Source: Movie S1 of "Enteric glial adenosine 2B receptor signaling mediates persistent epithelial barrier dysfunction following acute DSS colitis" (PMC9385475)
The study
The authors delete A2BRs from enteric glia in mice, induce colitis with dextran sodium sulfate, and test what glial A2BR signaling does in gut inflammation and epithelial barrier function. They also ask which second messengers the glial receptor uses.

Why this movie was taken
It is part of the basic description of receptor signaling, in tissue from wild-type control mice. A live whole-mount of colon myenteric plexus was loaded with the calcium dye Fluo-4 (green, brighter when cytosolic calcium rises). The legend calls it a longitudinal muscle preparation; the methods describe a circular muscle one. Single widefield view, no labels, 277 x 234 µm, one image per second, 294 frames (about 5 min), played at 30 frames per second. Drugs were perfused: the selective A2BR agonist BAY 60-6583 (1 µM) from 30 to 90 s, and ADP (100 µM), a P2Y1 receptor agonist, from 180 to 210 s. Fluo-4 is not restricted to one cell type.

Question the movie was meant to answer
Does calcium in the cells change during the recording, and if so when, where and in which cells?

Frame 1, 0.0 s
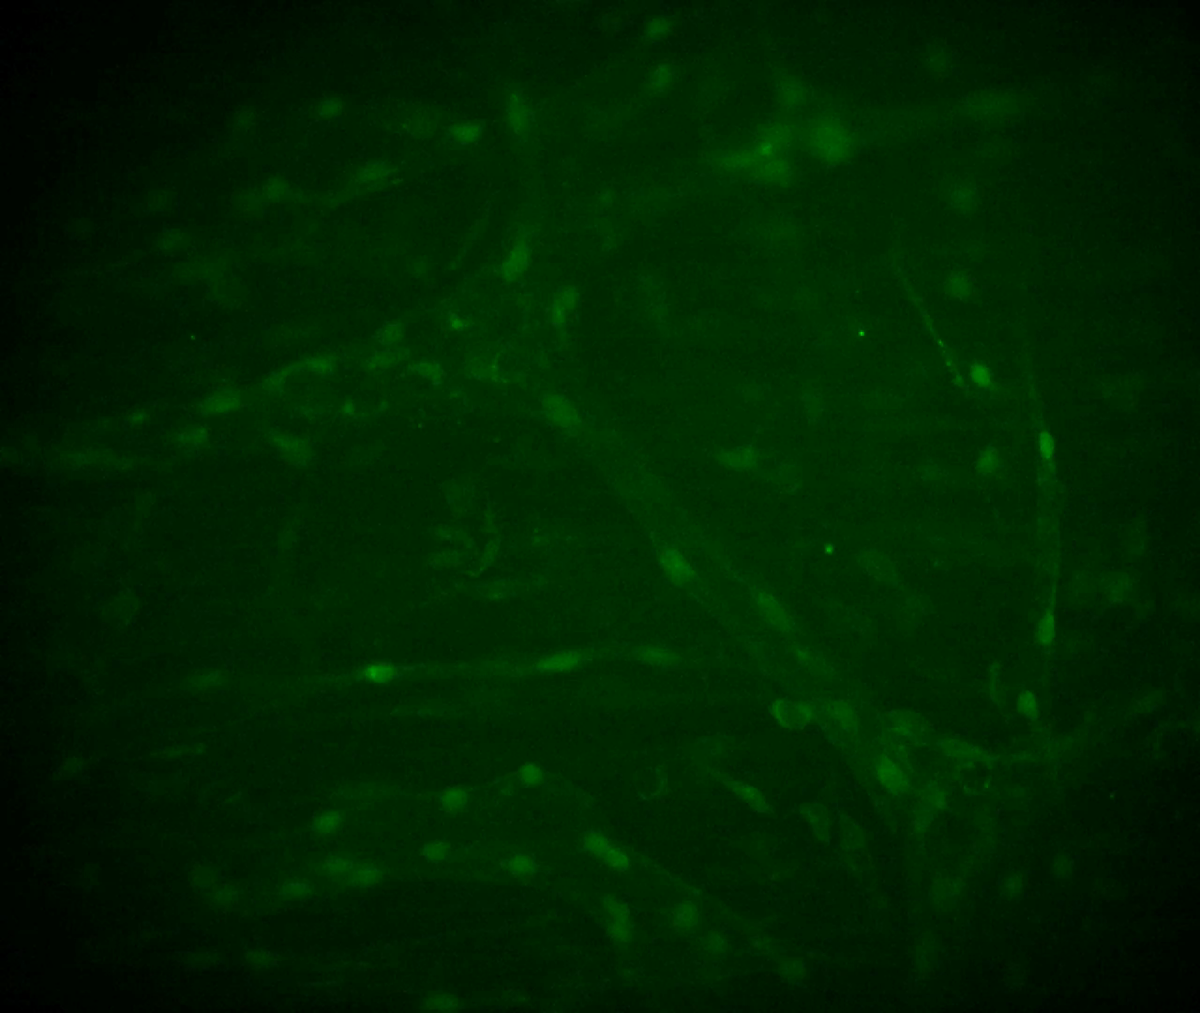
The myenteric plexus coordinates gut motility from within the muscle wall. Its neurons sit in ganglia, surrounded by enteric glia, and bundles of axons with their own glia link one ganglion to the next. Here a broad tract joins two cell clusters that are probably small ganglia or nodes, and finer strands carry single spindle-shaped cells out over the dim, faintly striated muscle. Many of the dye-loaded bodies are only about 6-10 µm across, and their size and place in ganglia and along tracts suggest glia. Without a marker, neurons, interstitial cells and other cells of the muscle layer remain possible.

Enteric glia sense purines released by active or injured cells. ADP acts on P2Y1, which works through Gq, phospholipase C and IP3 to release calcium from the endoplasmic reticulum. Extracellular enzymes break ATP and ADP down to adenosine, the ligand of A2BRs. These receptors typically raise cAMP through Gs but can also couple to Gq, so BAY 60-6583 tests whether they mobilise calcium here, and ADP then tests a known calcium pathway.

No drug has arrived, so this is the baseline. Cells glow weakly and unequally, but one frame cannot separate resting calcium from dye loading or focus.

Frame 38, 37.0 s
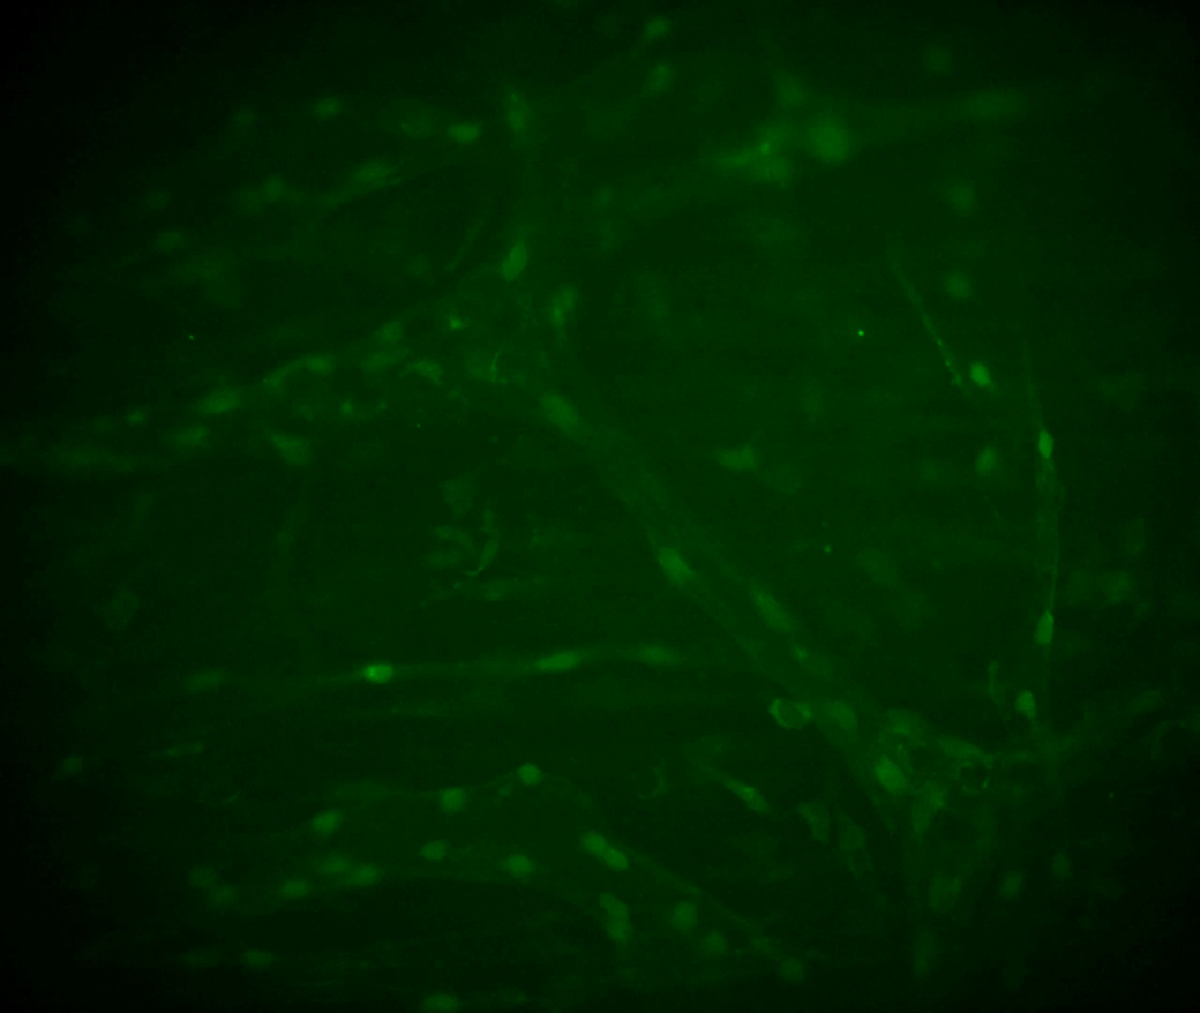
The plexus stays at rest: no cell in the two clusters, along the tract between them or on the finer strands shows a calcium rise that stands out from its starting level. The same cells remain the brighter ones throughout, so these differences are stable and probably reflect dye loading, focus or cell thickness as much as resting calcium. Fluo-4 fades very slightly across cells and muscle together, which fits bleaching or a small focus drift better than calcium falling in every cell type at once.

BAY 60-6583 has been flowing for only 7 s, and the chamber's dead volume and diffusion into the tissue probably delay its arrival at the receptors. Even after binding, a Gq-coupled A2BR would need time to build up enough IP3 to open the endoplasmic reticulum stores. The silence so far therefore serves as a quiet baseline and does not yet count against A2BR calcium signaling.

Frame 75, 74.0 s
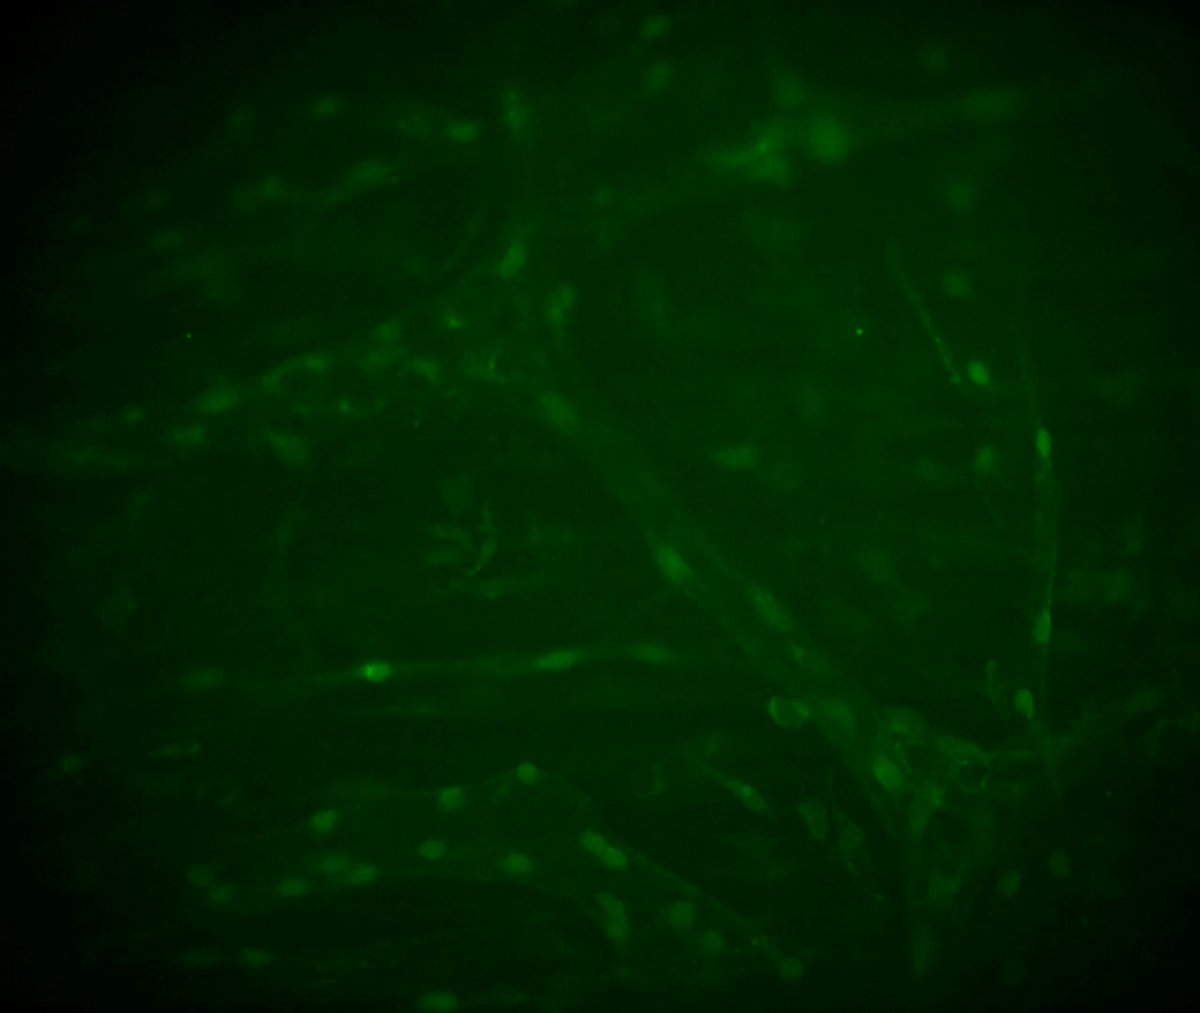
The plexus still holds its calcium near rest 44 s into the BAY 60-6583 perfusion. Cells in both clusters, along the tract and on the finer strands keep the same rank of Fluo-4 brightness, with no transient or cell-to-cell wave among them. The one exception lies outside the plexus: a thin body over the muscle brightens by about 14% for a single second at 67 s. Such a lone, brief flash is more likely spontaneous activity of a muscle or interstitial cell than a receptor response. Slow dimming continues in cells and muscle alike, best explained by bleaching or slight focus drift.

This silence carries only limited weight, because the time the agonist needs to cross the chamber and enter the tissue is unknown and may be tens of seconds. If it has arrived, any A2BRs activated here are not producing a large, synchronous calcium rise so far. In mouse colon A2BRs lie mainly on S100β-positive myenteric glia (PMC7290602), so the target is probably present. Those receptors may be raising cAMP through Gs, which Fluo-4 cannot report and which need not open IP3-gated stores. Nor does this yet show that the cells can respond at all: that needs the later ADP challenge.

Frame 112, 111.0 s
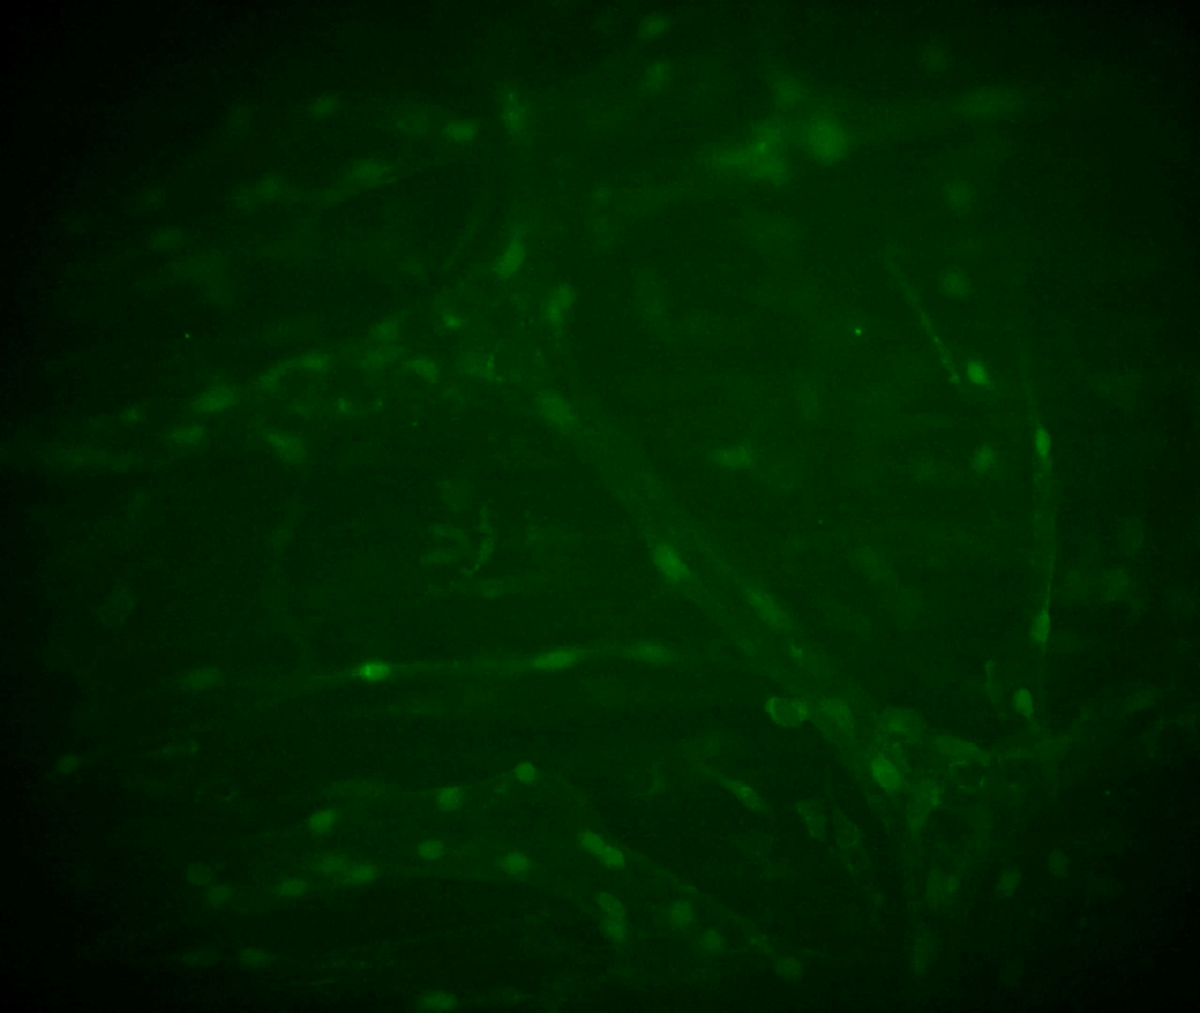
One cell raises its calcium during BAY 60-6583, while the rest of the plexus stays near rest. The rounded cell where the tract meets the lower cluster, at rest a bright rim around a dim centre, begins to brighten at 81 s, gains about a quarter of its resting Fluo-4 signal within 1-2 s as its centre fills, and is back near baseline by 87 s. A fainter body beside it, on the cluster side, rises by about 10% a second earlier and flickers again at about 108 s with a close neighbour. The cells around them keep their brightness and sharpness, so neither focus nor bleaching explains this.

The fast rise and slower fall look like a brief release from stores. It comes 51 s after the switch, when agonist delayed by the chamber could be in the tissue, so an A2BR response in a few sensitive cells, perhaps through Gq, is possible. A spontaneous transient, or purine released by a neighbour, is equally possible from a single event without a vehicle control.

Everywhere else, both clusters, the tract and the finer strands show only the slow dimming shared with the muscle. Most cells whose A2BRs were activated therefore probably did not engage strong store release; coupling through Gs to cAMP fits but is untested by this dye.

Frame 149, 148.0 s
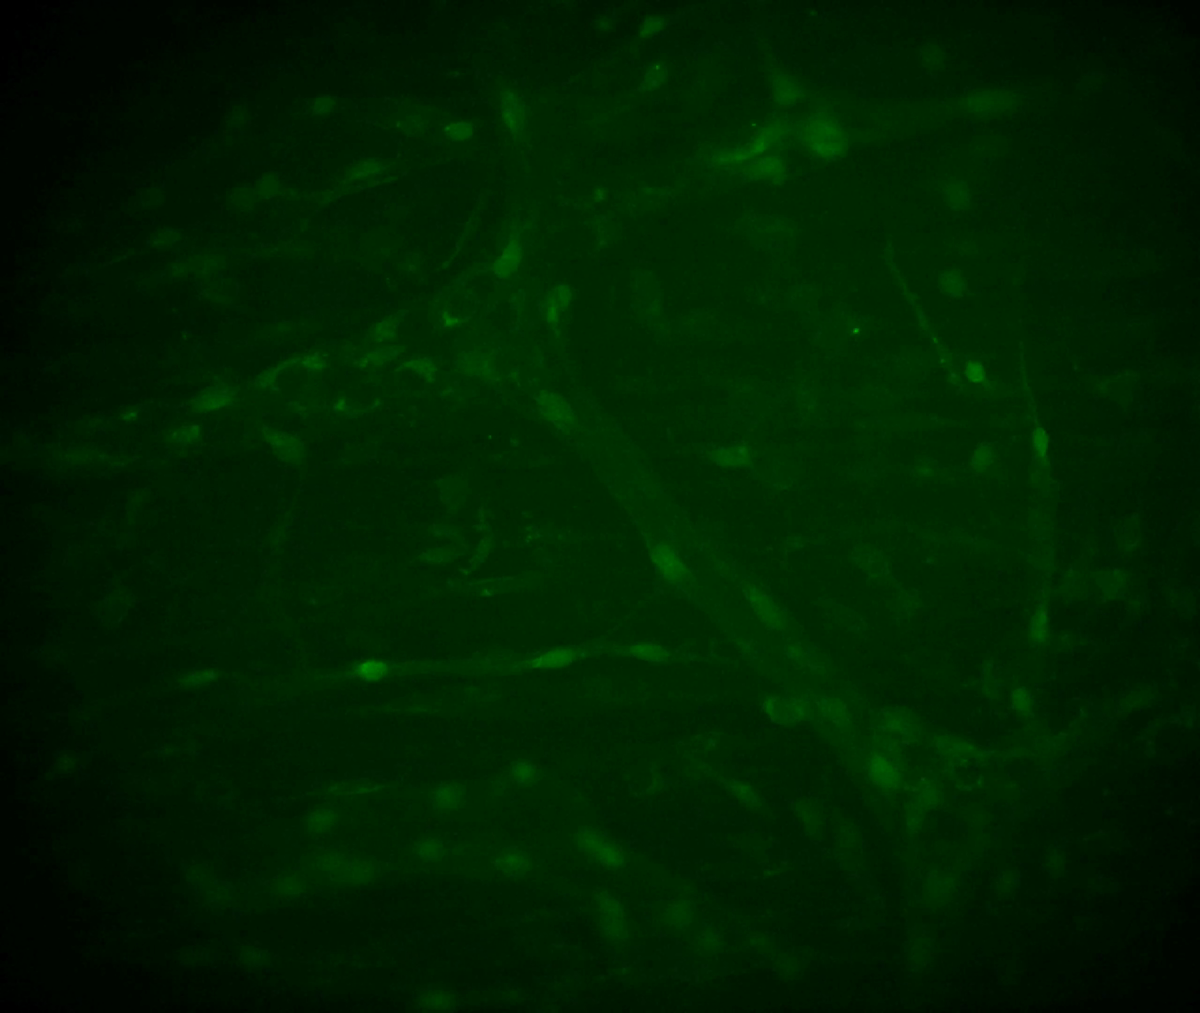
The plexus shows no further convincing calcium response, now almost a minute after BAY 60-6583 ended. Cells along the tract and fine strands stay near their earlier Fluo-4 level, and the rounded cell at the lower cluster's edge that fired at 81 s remains at rest. Between 123 and 130 s, cells in and around the upper cluster sharpen while the small round cells beneath the lower strand blur and look dimmer. These opposite changes, in nuclei-sized bodies and fibres alike, fit a focus shift through uneven tissue, from muscle movement or refocusing, better than calcium rising in one group and falling in another.

The sharper view shows crescent-shaped cells curving around dark, rounded spaces in the upper cluster. Enteric glia wrap neuronal cell bodies this way, so these are probably glia around weakly loaded neurons, which strengthens the ganglion reading.

A late, strong and widespread calcium response to A2BR activation now looks less likely, though small rises could hide in the focus change. ADP is still 32 s away, so whether most of these cells can raise calcium remains untested.

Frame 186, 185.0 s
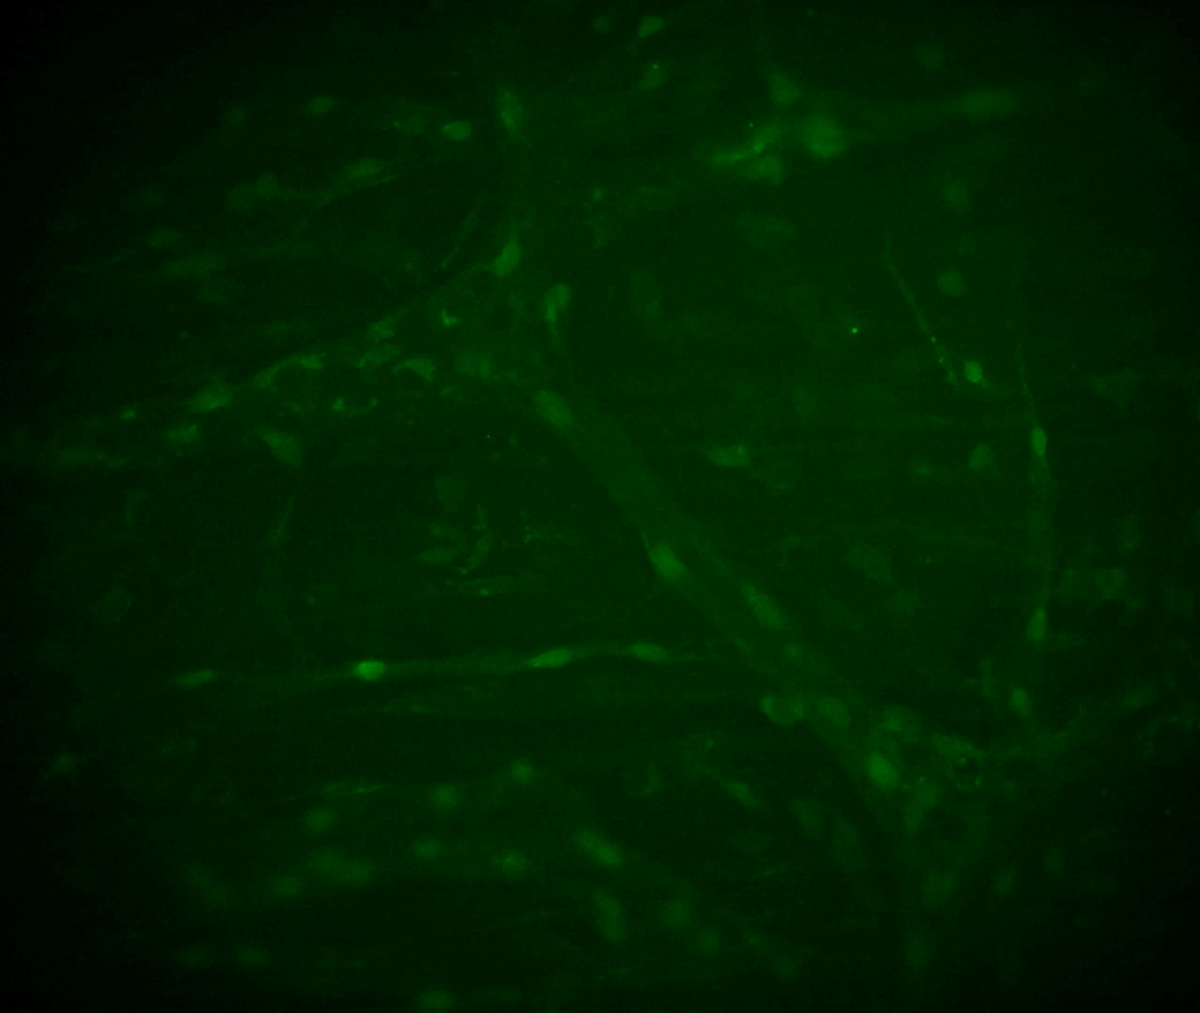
The plexus stays almost quiet up to and just past the switch to ADP. Cells in both clusters, along the tract and on the finer strands hold their own Fluo-4 level, including the crescent-shaped probable glia in the upper cluster. Two small exceptions show that the tissue is not completely silent. A thin body over the muscle beside a fine strand flashes by about 30% at 176 s and is nearly back within 2 s, probably a muscle or interstitial cell firing spontaneously. The brightest cell of the lower cluster has also begun to creep up by a few percent since about 184 s, while its neighbours stay flat. That rise is too early and too gradual to assign to ADP, which has been flowing for only 5 s and has probably barely reached the tissue.

The sharpness gained in the upper cluster and lost in the lower round cells has persisted without further change, as expected if the focal plane shifted once and not if calcium rose and recovered.

Most cells therefore enter the ADP challenge from a stable, low-activity state, with no late wave of calcium 95 s after BAY 60-6583 ended. P2Y1 must still generate IP3 and open the stores, so this says nothing yet about whether they can respond.

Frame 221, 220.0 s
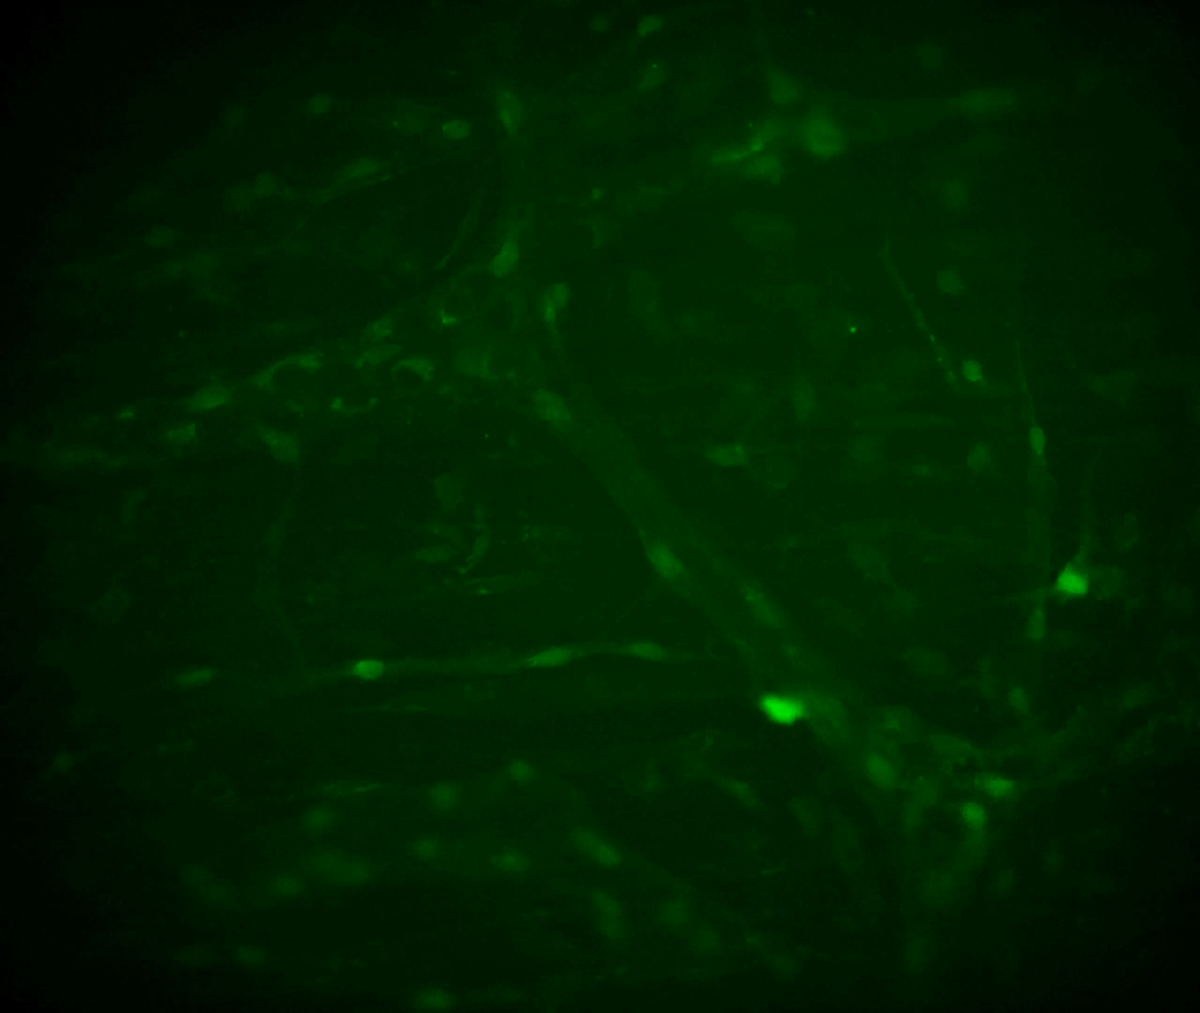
A few cells at and near the lower cluster now release calcium strongly, each several-fold above rest or close to it. Before this, only the cluster's brightest cell stirred, peaking about 9% up at 188 s and settling by about 200 s; everything was flat again until 214 s. At 215 s the rounded cell where the tract meets the cluster starts to rise and is about fourfold above rest within a second. In the cell beside the nearby fine strand, the thin process lights first, at 215 s, and the cell body follows at 216 s, so this signal probably began in or reached the process first. From 215-217 s a few faint bodies over the muscle brighten too, and by 220 s two cells at the cluster's far side have jumped. Neighbours keep their brightness and sharpness, so this is not a focus shift.

A steep rise from rest fits P2Y1 driving IP3-mediated store release, though the frames do not show the calcium source. The scattered first responders may differ in receptor number or in when ADP reaches them. Muscle-layer bodies among them mean that the response is not only glial; the cell with the process could itself be interstitial.

The response begins 35 s after the ADP switch and 5 s after its nominal end, probably reflecting perfusion delay. With a similar delay, BAY 60-6583 would have been in the tissue from about 65 to 125 s, so the small transient of the rounded cell at 81 s falls inside that window and may be an agonist response. This same cell is now among the first and strongest to fire, so it may simply be unusually excitable.

